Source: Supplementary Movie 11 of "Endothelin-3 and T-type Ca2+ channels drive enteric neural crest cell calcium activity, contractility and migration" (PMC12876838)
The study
The authors image calcium in mouse embryonic enteric neural crest cells, the migratory cells that colonise the gut and form its nervous system, and test how calcium activity is controlled and whether it relates to migration.

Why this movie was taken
It belongs to a 2D migration assay at x60. A midgut explant from an E11.5 mouse embryo expressing the calcium reporter GCaMP6f in neural crest cells (Ht-PA::Cre x GCaMP6f) was cultured for one day on a polymer coverslip under agarose, in medium with 10 ng/mL GDNF; crest cells migrated out onto the coverslip. No other drug is mentioned for this movie. Grey shows GCaMP, brighter when calcium rises. The nucleus is the dark area within the brighter cytoplasm; the outline and cross should be its boundary and centroid, tracked by a deep-learning model (SAM2). Spinning-disk imaging at 1 Hz; printed clock 00:00 to about 14:54 min:sec. Scale bar 10 µm.

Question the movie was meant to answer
How do the calcium signal and the position of the nucleus change over time in a migrating cell, and is there any relation between them?

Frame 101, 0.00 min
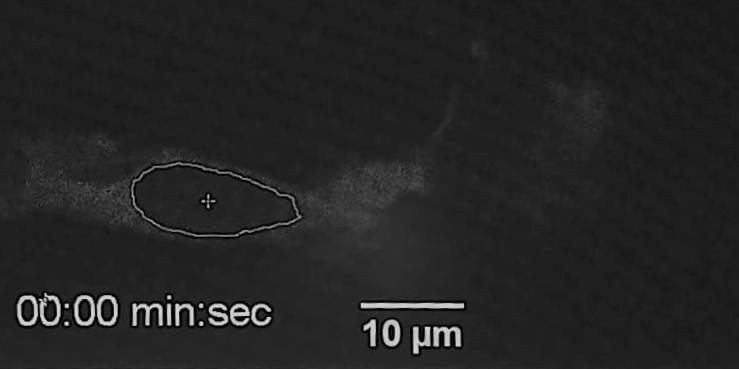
This enteric neural crest cell has left the E11.5 midgut explant and is crawling on the coverslip beneath agarose, with GDNF present, which is known to attract these cells through the RET receptor. Its cytoplasm carries GCaMP6f, which brightens when calcium binds its calmodulin domain; the reporter is largely kept out of the nucleus, so the nucleus appears as a dark body. In migrating cells generally, actin-driven protrusions advance the front, while actomyosin contraction and microtubule motors bring the bulky nucleus along, often in steps. Cytosolic calcium, released from the endoplasmic reticulum or entering through membrane channels, can activate myosin through calmodulin and myosin light-chain kinase, so a calcium rise could plausibly accompany a nuclear move. The recording tests whether the two are related in time.

At the start the cell appears to be near resting calcium: GCaMP is only faintly above background on both sides of the nucleus, with no bright transient. The cell is stretched along one axis, and its nucleus, about 16 by 7 µm, is elongated the same way and tapers at one end. Beyond that tapered end lies a broader patch of cytoplasm with a thin process, probably the leading side, though one frame cannot establish direction.

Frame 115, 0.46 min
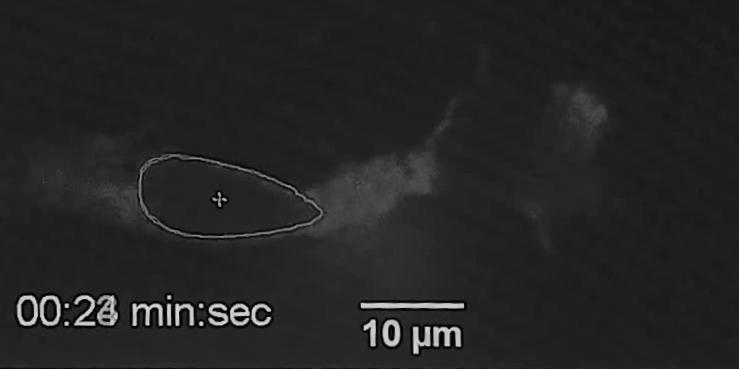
The nucleus appears to have begun a small move toward the presumed leading side without a cell-wide calcium spike. Its centroid shifts about 1 µm by roughly 24 s. Much of the tapered tip's 2 µm advance coincides with a disagreement between two outlines near 6 s, so part of it may be tracking error. The later, steadier drift, with the rear edge following, is more convincing and supports the direction guessed earlier. The nucleus keeps its teardrop shape, as expected if it is being drawn or squeezed into a narrower neck of cytoplasm, though the forces are not visible.

GCaMP brightens modestly in the cytoplasm ahead of the nucleus while the trailing cytoplasm dims. This could be a slight local calcium rise at the front, but cytoplasm thickening or moving into focus would look similar. A separate patch beyond the thin process also brightens; whether it belongs to this cell or a neighbour is unclear. So far, small nuclear movement does not require a large calcium transient.

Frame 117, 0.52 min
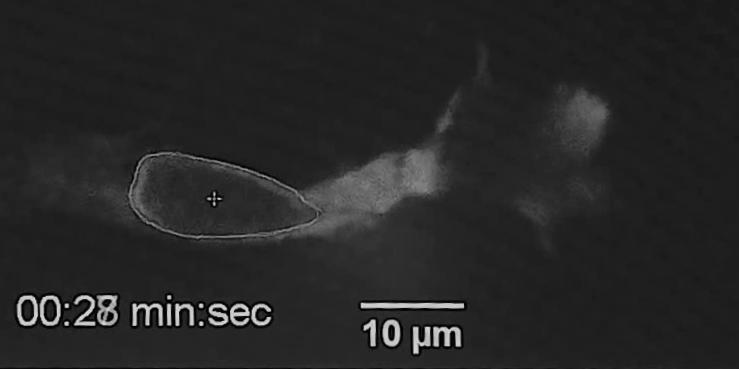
Calcium has shot up in the leading part of the cell and is at or near its peak. Within about 4 s, GCaMP nearly doubles above background in the cytoplasm ahead of the nucleus, most strongly in its far part, and brightens along the thin process and in the separate patch, which doubles too. A weaker increase appears over the nucleus and as a crescent inside the rear of its outline, probably from this cell's thin cytoplasm around the nucleus. Release from the endoplasmic reticulum or entry through membrane channels could act this fast. The material behind the nucleus does not brighten and dims slightly, so a small focus shift may contribute, but it would not easily double the signal in three separate parts of the front at once. The patch is therefore either connected to this cell or a neighbour responding with it.

The nucleus does not advance as the signal rises. Its centroid slips back about 0.3–0.5 µm, mainly because the rear outline moves back while the tip barely retreats. Since the outline now encloses the bright crescent, tracking may exaggerate this. The earlier forward drift was therefore not sustained, and I overstated it as evidence of direction.

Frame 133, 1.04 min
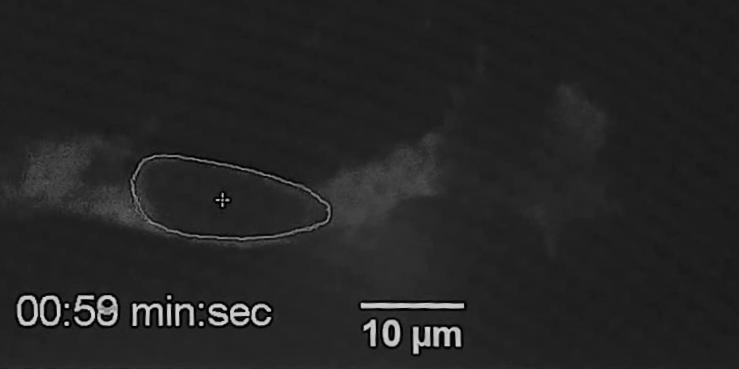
The cell's front calcium rise was brief and is probably being cleared by pumps returning calcium to the endoplasmic reticulum and out across the membrane. GCaMP ahead of the nucleus falls steeply over about 10 s after the 28 s peak, then levels off. A rise within seconds followed by this slower decline fits a small transient. However, the process and separate patch fade together with it, so a focus change is still possible.

The nucleus creeps about 0.8 µm toward the presumed front, mostly while calcium is falling or low. Its tip advances about 1 µm and becomes blunter, while the rear barely moves. This could be delayed contraction or nuclear relaxation, but fading cytoplasm may also let the tracked edge spread forward.

In the last 6 s or so, GCaMP brightens in the trailing cytoplasm while the front stays dim. This could be a separate, local rise behind the nucleus, though changing focus or an overlapping neighbour could also explain it.

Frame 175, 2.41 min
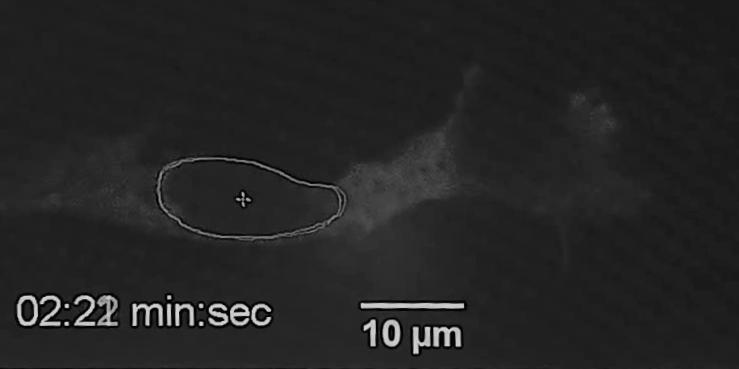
The cell moves its nucleus steadily forward with no large calcium transient of its own. The centroid advances about 2 µm in 83 s, roughly 1.4 µm/min and without an obvious jump. The rear outline moves about 2.5 µm and the tip about 1.4 µm, mostly late, so the nucleus shortens. An indentation forms behind its blunting tip, as if it were entering a narrow neck, pushed from behind by actomyosin or pulled from ahead; neither force is visible.

The GCaMP rise behind the nucleus peaks near 1:02, is gone by about 1:14 and does not return. It runs its whole course while the front and lamella stay flat, so a focus change is unlikely; it is a rise confined to this cell's rear or a transient in a neighbouring cell. If it was this cell's calcium, it could have triggered rear contraction, but movement continues long after it fades. Calcium in front stays low and steady, with dark spots that are probably vesicles or other organelles excluding the reporter.

The separate patch also shifts forward by about 1 µm, with a faint veil now reaching toward it. It may be this cell's thin leading lamella advancing, which supports the presumed direction, but stage drift could account for part of the shared shift.

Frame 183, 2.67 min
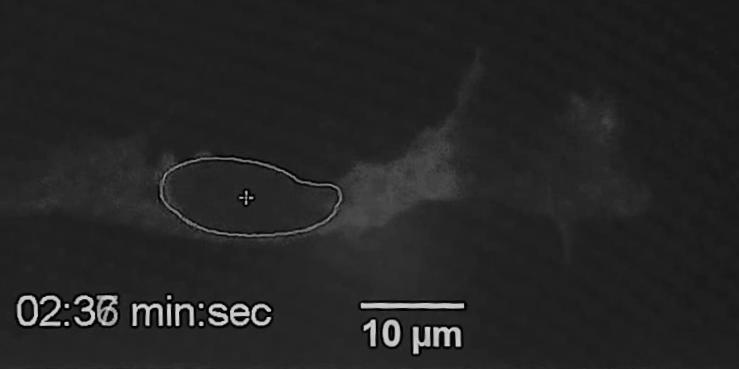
The cell fires a second brief calcium transient, about two minutes after the first, and it is the clearer of the two. GCaMP begins to rise around 2:23, peaks near 2:27 and is close to baseline by 2:37, as expected for fast release or entry followed by pumping. The front cytoplasm, the thin process, the faint veil and the separate patch brighten together, so the patch probably belongs to this cell's leading lamella.

A crescent at the nucleus's rear also brightens, but the cytoplasm beyond it does not. That trailing material may therefore be a neighbour, which weakens my earlier reading of a calcium rise behind this nucleus.

The nucleus does not jump at the peak. Its centroid stalls or slips back slightly, then creeps about 0.5 µm forward as calcium falls, similar to the first event but barely above tracking error. Small bulges appear at the upper rear, possibly blebs from actomyosin contraction, and the process extends about 1.5 µm.

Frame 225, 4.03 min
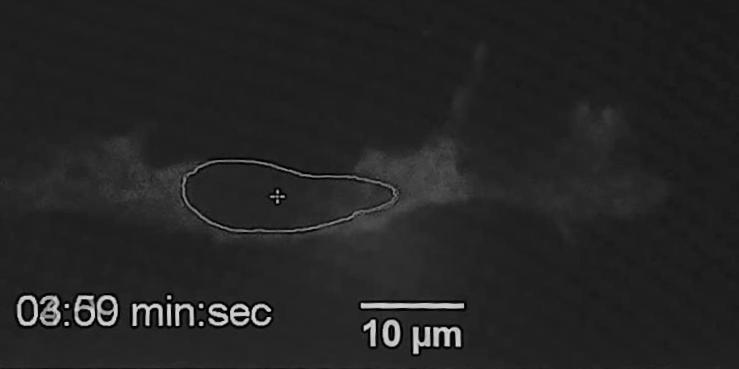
The cell feeds its nucleus into the narrow front, in phases. The centroid advances about 2.8 µm in 82 s. First the rear moves up about 2 µm in roughly 30 s, then it nearly stops. Meanwhile the cytoplasm just ahead of the nucleus dims progressively from 2:40 to 3:50, over a few micrometres, while cytoplasm farther forward keeps its brightness, as expected if the nuclear tip slides gradually under or into it. The outline lags behind this: its tip flickers back and forth from about 3:20, then jumps 3 µm within one or two seconds near 3:55, with no matching movement of the cell. The apparent stretch from about 17 to 21 µm is therefore largely the outline catching up, not a sudden nuclear lunge. The gradual advance still fits a deformable nucleus squeezed or drawn into a neck of cytoplasm.

GCaMP in the trailing cytoplasm rises from about 3:23, peaks at 3:27–3:29 and is down by about 3:40, while the front and lamella do not rise. This is the second such event there, after the one near 1:02, and neither coincides with this cell's two transients, which suits a separate neighbour, though a confined rise in this cell's rear is possible.

The thin upper process looks fainter and narrower while the lamella ahead spreads slightly; with the reporter this dim, that could be withdrawal or simply low signal.

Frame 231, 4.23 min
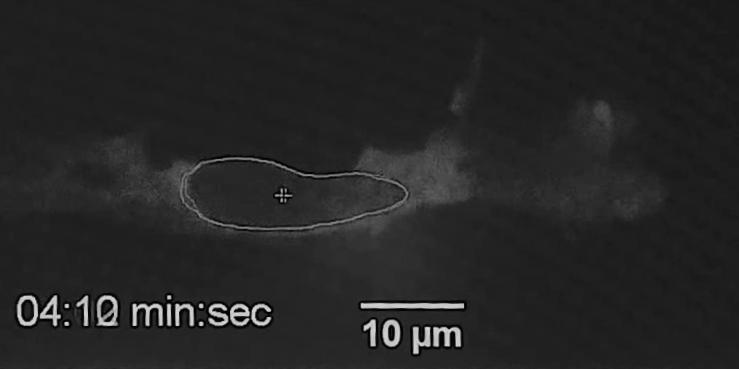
The cell fires a third calcium transient, roughly 96 s after the second. GCaMP rises within about 2 s, peaks near 4:02 and is close to baseline by 4:12, again fitting fast release or entry followed by pumping. The front cytoplasm, a rim beneath the nucleus, the upper process, the leading lamella and a crescent at the nucleus's rear brighten together, while the trailing material beyond the crescent does not. This supports one connected cell with a separate neighbour behind it. The process also reappears at its former length, so its faintness just before was at least partly low signal, not withdrawal.

The nucleus stalls at the peak, then its centroid creeps about 0.6 µm forward and its blunting tip about 1 µm, mostly after 4:05 as calcium falls. The same order has now occurred three times, consistent with delayed contraction. However, the bright rim during the peak could hold the outline back and its fading could let it spring forward, and the outline's tip was unstable in the seconds before this transient, so such small steps need caution.

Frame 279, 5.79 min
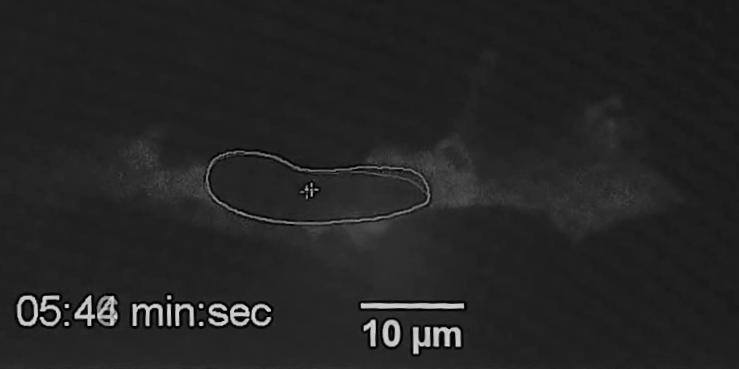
The cell carries its nucleus forward again with no calcium transient; GCaMP stays flat in the front and lamella throughout. The centroid advances about 2.6 µm by 5:44, roughly 2 µm of it before 4:59 (2.6 µm/min), then slows to about 0.7 µm/min. Rear and tip move by similar amounts, so the nucleus translates with little change in length. Its tip broadens and the indentation persists, suggesting that more of the nucleus is passing into the neck. The early movement continues a fast phase that began as the third transient decayed, about 1.5 µm in 20 s from 4:04. It could be an after-effect of that transient, or ongoing traction independent of calcium spikes.

Meanwhile, the lamella extends 1–2 µm, becomes more angular and joins the cell body through a clearer bridge, as expected if protrusion is concentrating along the axis of travel. The upper process grows fainter, but its tip can still be traced.

The trailing cytoplasm narrows and its near edge follows the nucleus by about 2 µm. A neighbour following in contact fits best, since this material brightens on its own schedule, although some of it next to the nucleus may be this cell's own rear.

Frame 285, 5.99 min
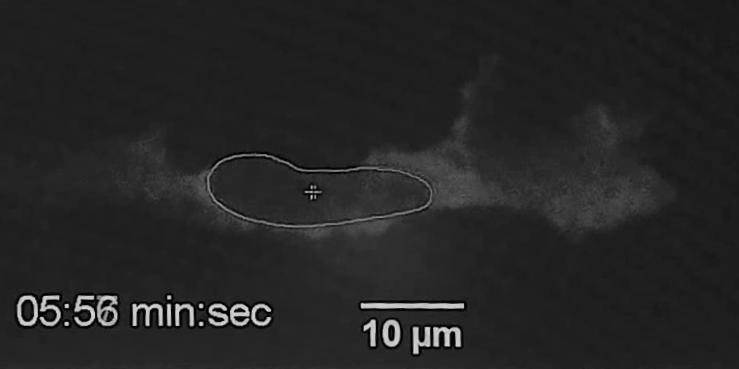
The cell fires a fourth calcium transient, roughly 108 s after the third. GCaMP begins to rise at about 5:46, peaks near 5:50 and is well down by 5:56, though still slightly above its starting level. The front, the lamella and the crescent at the nucleus's rear start together and reach their peaks within about 2 s of one another, so calcium spreads through the cell faster than this sampling can order, or is released throughout it at once. The trailing material beyond the crescent stays flat, so a separate, following neighbour again looks more likely.

A rounded bulge about 2 µm wide appears at the base of the upper process during the rise, then flattens back into it by 5:56. It resembles a bleb driven by calcium-activated actomyosin contraction, but cytoplasm moving along the process could also produce it.

The nucleus stalls again: its centroid moves no more than about 0.4 µm. Its rear outline briefly moves inward where the crescent is brightest, probably a tracking effect. Any creep forward as calcium falls matches earlier transients in order but is near tracking error.

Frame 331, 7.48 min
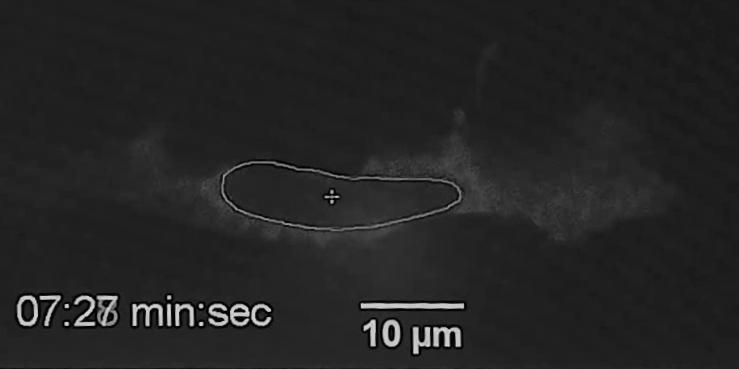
The cell advances its nucleus slowly, then faster, with no calcium transient of its own; the front and lamella stay flat throughout. The centroid creeps about 0.6–0.9 µm in the first minute, then moves about 1.2 µm in the 30 s after 6:57, more than a minute after the fourth transient peaked. This delay weakens the idea that each transient directly triggers a step; ongoing traction or rear contraction is at least as likely. The tip gains about 2.8 µm and the rear about 1.8 µm, so the nucleus lengthens as its indentation flattens, probably remoulding as it passes through the neck.

GCaMP in the trailing cytoplasm rises from about 6:12, peaks near 6:18 and is back down by 6:28, lighting broad material behind the nucleus and a band along its underside, while the front and lamella stay dim. This is the third such event, after 1:02 and 3:27, and again none coincides with this cell's spikes, so a neighbour with its own calcium timing, touching or lying under this cell's rear, is the best explanation.

The lamella's leading edge makes no clear advance, so the nucleus is catching up with it. The upper process thins and looks interrupted, consistent with withdrawal or simply low reporter signal.

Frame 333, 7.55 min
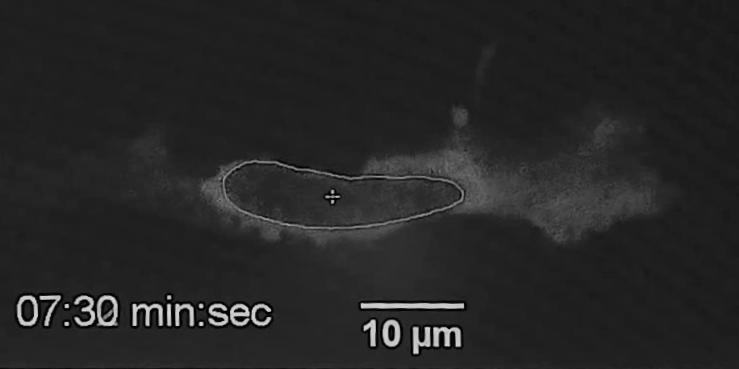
The cell is firing its fifth calcium transient, about 100 s after the fourth peaked. Within about 2 s, GCaMP rises in the cytoplasm ahead of the nucleus, across the lamella to its upper corner, in the rim beneath the nucleus and in the crescent at its rear. With intervals of roughly 95–120 s, the spikes look loosely rhythmic, perhaps because endoplasmic reticulum stores must refill or release channels recover, though neither is visible. The crescent is already brighter in the first second or so, so this spike too involves front and rear nearly together.

The trailing material does not brighten and dims slightly, again favouring a separate neighbour. A faint gain over the nucleus is probably thin cytoplasm above or below it.

The nucleus is essentially still: its centroid shifts by no more than about 0.1 µm and its tip by 0.2–0.3 µm, within tracking error, so no step accompanies the rise. A bead on the upper process brightens too, suggesting it is still connected despite the interrupted appearance.

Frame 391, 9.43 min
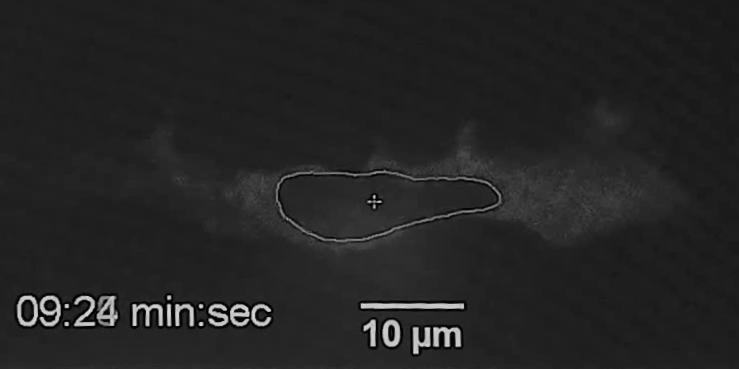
The cell follows its fifth calcium transient with one of its quickest nuclear advances. By 7:50 GCaMP is back near baseline in the front and lamella, and the centroid has moved about 1.5 µm in 20 s, matching the burst after the third transient. It then slows to roughly 1.7 µm/min on average, covering about 4 µm in all by 9:24. This fits contraction lagging a calcium pulse, but movement continues for a minute and a half at low calcium, so ongoing traction probably contributes. No sixth transient occurs in this interval.

The nucleus moves front first: its tip gains about 3 µm by 8:28 and then nearly stops, while the rear keeps advancing, over 5 µm in total. The nucleus therefore stretches slightly, then shortens, widening behind its narrow front, perhaps squeezed from behind against the neck.

The upper process withdraws to a short stub: its bead merges into the base, then the separated far shaft slides toward the stub, touches it by about 8:00 and is absorbed by about 8:40. That sliding shows true retraction rather than dimming alone. The trailing material follows closely, so some of it could be this cell's own retracting tail.

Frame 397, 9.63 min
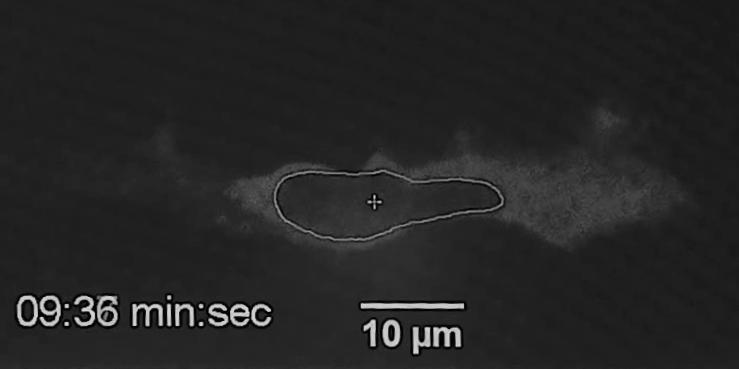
The cell fires its sixth calcium transient, about 118 s after the fifth, keeping the loose two-minute rhythm. GCaMP is already rising at 9:26 in both the front cytoplasm and the rear, peaks near 9:28–9:30 and is mostly down by 9:36, again fitting fast release or entry followed by pumping.

This rise reveals a pointed tail, extending about 5 µm behind the nucleus and brightening in step with the lamella, while the fainter material farther back does not. The cell therefore has a short rear of its own, probably with a neighbour behind it; I was wrong to treat all the trailing cytoplasm as one structure.

The nucleus stalls: its centroid barely moves, while its rear and tip shift only about 0.3 µm in opposite directions. Unlike after earlier transients, it has not yet crept forward as calcium falls.

The upper process's stub fades as its base swells, then flattens. Calcium-activated contraction could withdraw it, though the tip may simply have left focus.

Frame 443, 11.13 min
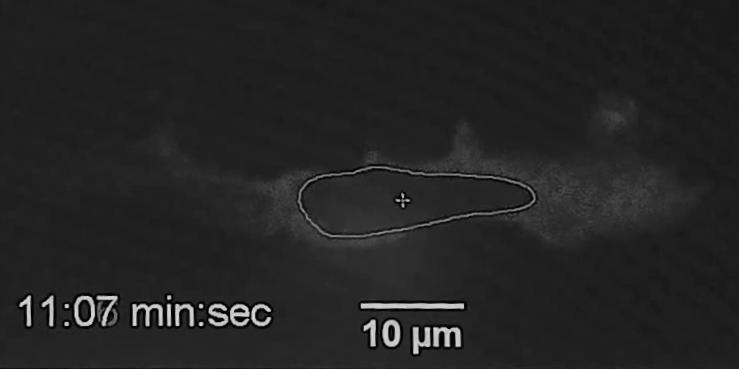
The cell holds its nucleus still for about 30 s after the sixth transient, then advances it with no transient of its own. The centroid barely moves until 10:06, then gains almost 3 µm in a minute while GCaMP in the front and lamella stays low. The tip leads steadily and the rear catches up mainly between 10:22 and 10:37, fitting a nucleus drawn ahead before its rear releases. This delay contrasts with the quick advance after the fifth transient, so any calcium-to-movement lag is variable.

The trailing material brightens sharply from about 9:43, peaks near 9:47 and is down by 9:57, while the lamella stays flat. Earlier rises there came near 1:02, 3:27 and 6:18, so the neighbour fires every 2.5 to 3.5 min, slower than this cell's spikes. This latest rise comes only some 18 s after the sixth transient and overlaps the pause in nuclear movement, so it is worth asking whether contact with the neighbour holds the rear; nothing here shows that it does.

The upper stub regrows to about 2 µm by 10:51, so its last fading was not permanent withdrawal. It stays in place, as does a small spike above the nucleus, while the nucleus slides past. Both are probably anchored to the coverslip, which argues against stage drift.

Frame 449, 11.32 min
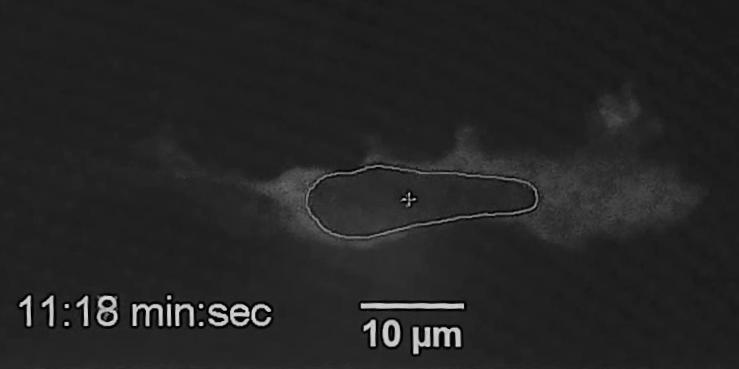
The cell fires its seventh calcium transient, about 100 s after the sixth, so the loose rhythm persists. GCaMP begins to rise after 11:08, is strong by 11:10, peaks near 11:12 and is mostly down by 11:18. Front, nuclear rim, tail and both upper projections brighten together, too synchronously at this sampling to show an origin. The isolated patch above the lamella also brightens, probably because a thin, dim sheet connects it to this cell. The thin trailing strand does not, again suggesting it is a neighbour or lies outside this cell's signal.

The tail and the crescent behind the nucleus fade more slowly than the front, perhaps from slower clearance or a thicker rear in focus.

The nucleus holds still through the peak. After 11:14 its centroid creeps about 0.5 µm forward, the rear moving about 0.7 µm and the blunting tip only 0.2 µm. This fits delayed rear contraction, but the nucleus was already advancing beforehand, and the bright rear rim could bias the outline.

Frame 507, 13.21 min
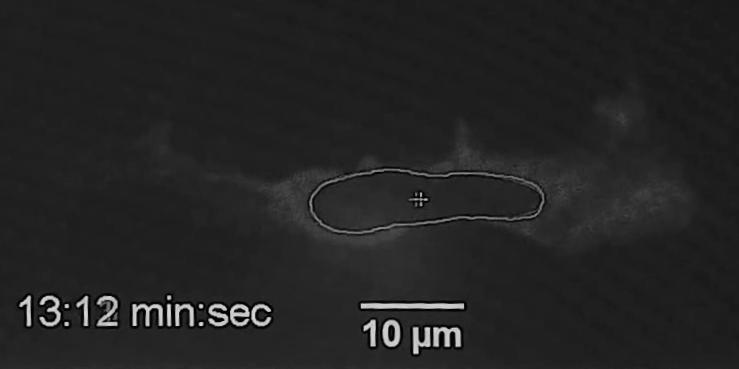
The cell remodels its nucleus more than it transports it. Over 114 s the centroid gains only about 1 µm, while the rear stays within about 0.5 µm of its start. The tip advances just over 1 µm by 12:15, then eases back about 0.5 µm. Meanwhile the front broadens, the rear lobe slims and a waist remains between them, so nuclear material is probably shifting forward through the neck. A still-adherent tail could be holding the rear, though adhesions are not visible.

GCaMP in the front and lamella decays to a low level and this cell fires no transient, although two minutes have passed since its last peak; the rhythm has stretched. Behind it, the trailing cell fires instead: from about 12:00 the thin strand lights up with its beads, a spread of material along the tail follows, the signal peaks near 12:04 and it is gone by about 12:17. The lamella stays flat. This is the fifth such event, 137 s after the one at 9:47, so the neighbour keeps its own timing. Its strand reaches or overlaps this cell's tail.

The slow, partly reversed movement after the seventh transient shows that a spike does not reliably produce a nuclear step. The upper stub flattens by 11:56, then regrows as a thinner spike about 3 µm long at the same anchored site, all at low calcium. The lamella makes no clear advance.

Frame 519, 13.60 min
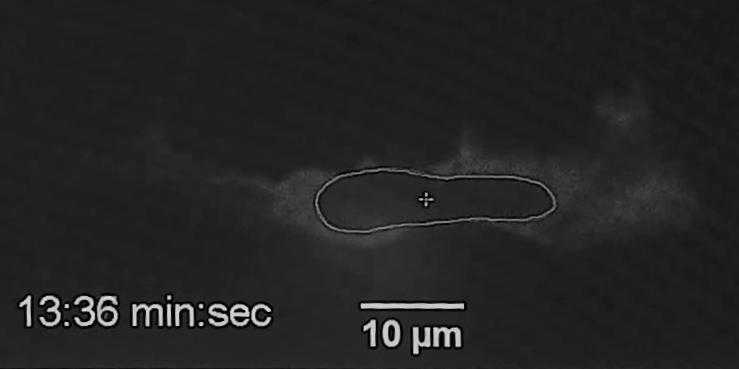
The cell resumes moving its nucleus forward while its own calcium stays low. The centroid gains about 0.6–0.7 µm in 24 s, or nearly 2 µm/min, mostly after 13:20. The rear follows by about 0.6 µm and the tip gains about 1.1 µm, roughly half of that in the last 4 s, so the nucleus lengthens slightly. The rear is therefore no longer fixed in place, as it was over the previous two minutes. The waist persists, which suggests the nucleus is still passing through the neck.

GCaMP in the lamella stays flat and the front dims only slightly. The rear near the nucleus is a little brighter around 13:11, but without a matching rise in front it is too small and local to count as a spike. More than 140 s after its last peak, the cell has therefore gone longer than in any earlier interval without firing, yet its nucleus moves at about its usual pace. Movement at this speed does not need a recent calcium transient.

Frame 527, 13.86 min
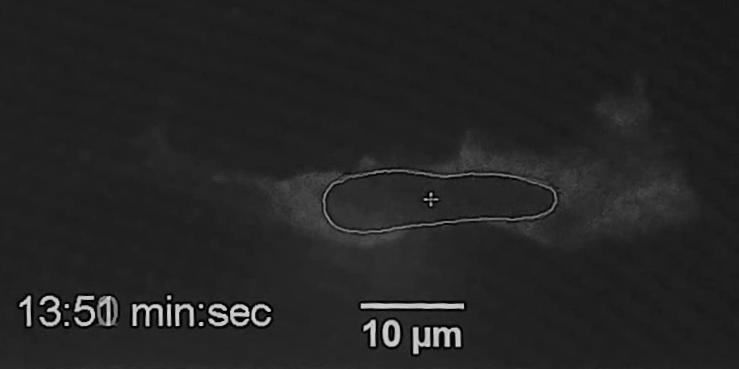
The cell fires its eighth transient, about 147 s after the seventh peaked, the longest gap so far. GCaMP begins to rise by 13:37, peaks near 13:41 and is close to baseline by 13:51. Front, lamella, tail, upper spike and the isolated patch brighten together, again as one connected cytoplasm. The far trailing strand does not brighten, consistent with a neighbour. The lamella's rise is as strong as in earlier spikes, so the longer wait brought a later spike of similar size rather than a failing one.

The nucleus had been advancing before the spike, then stalls as calcium rises. Its centroid then creeps about 0.4 µm, mostly after 13:43, while calcium falls. The rear moves about 0.7 µm away from a nearly stationary tail while the tip holds, so the nucleus shortens. This repeats the pattern after the seventh transient and could reflect delayed actomyosin squeezing at the rear, but fading perinuclear signal could bias so small a shift.

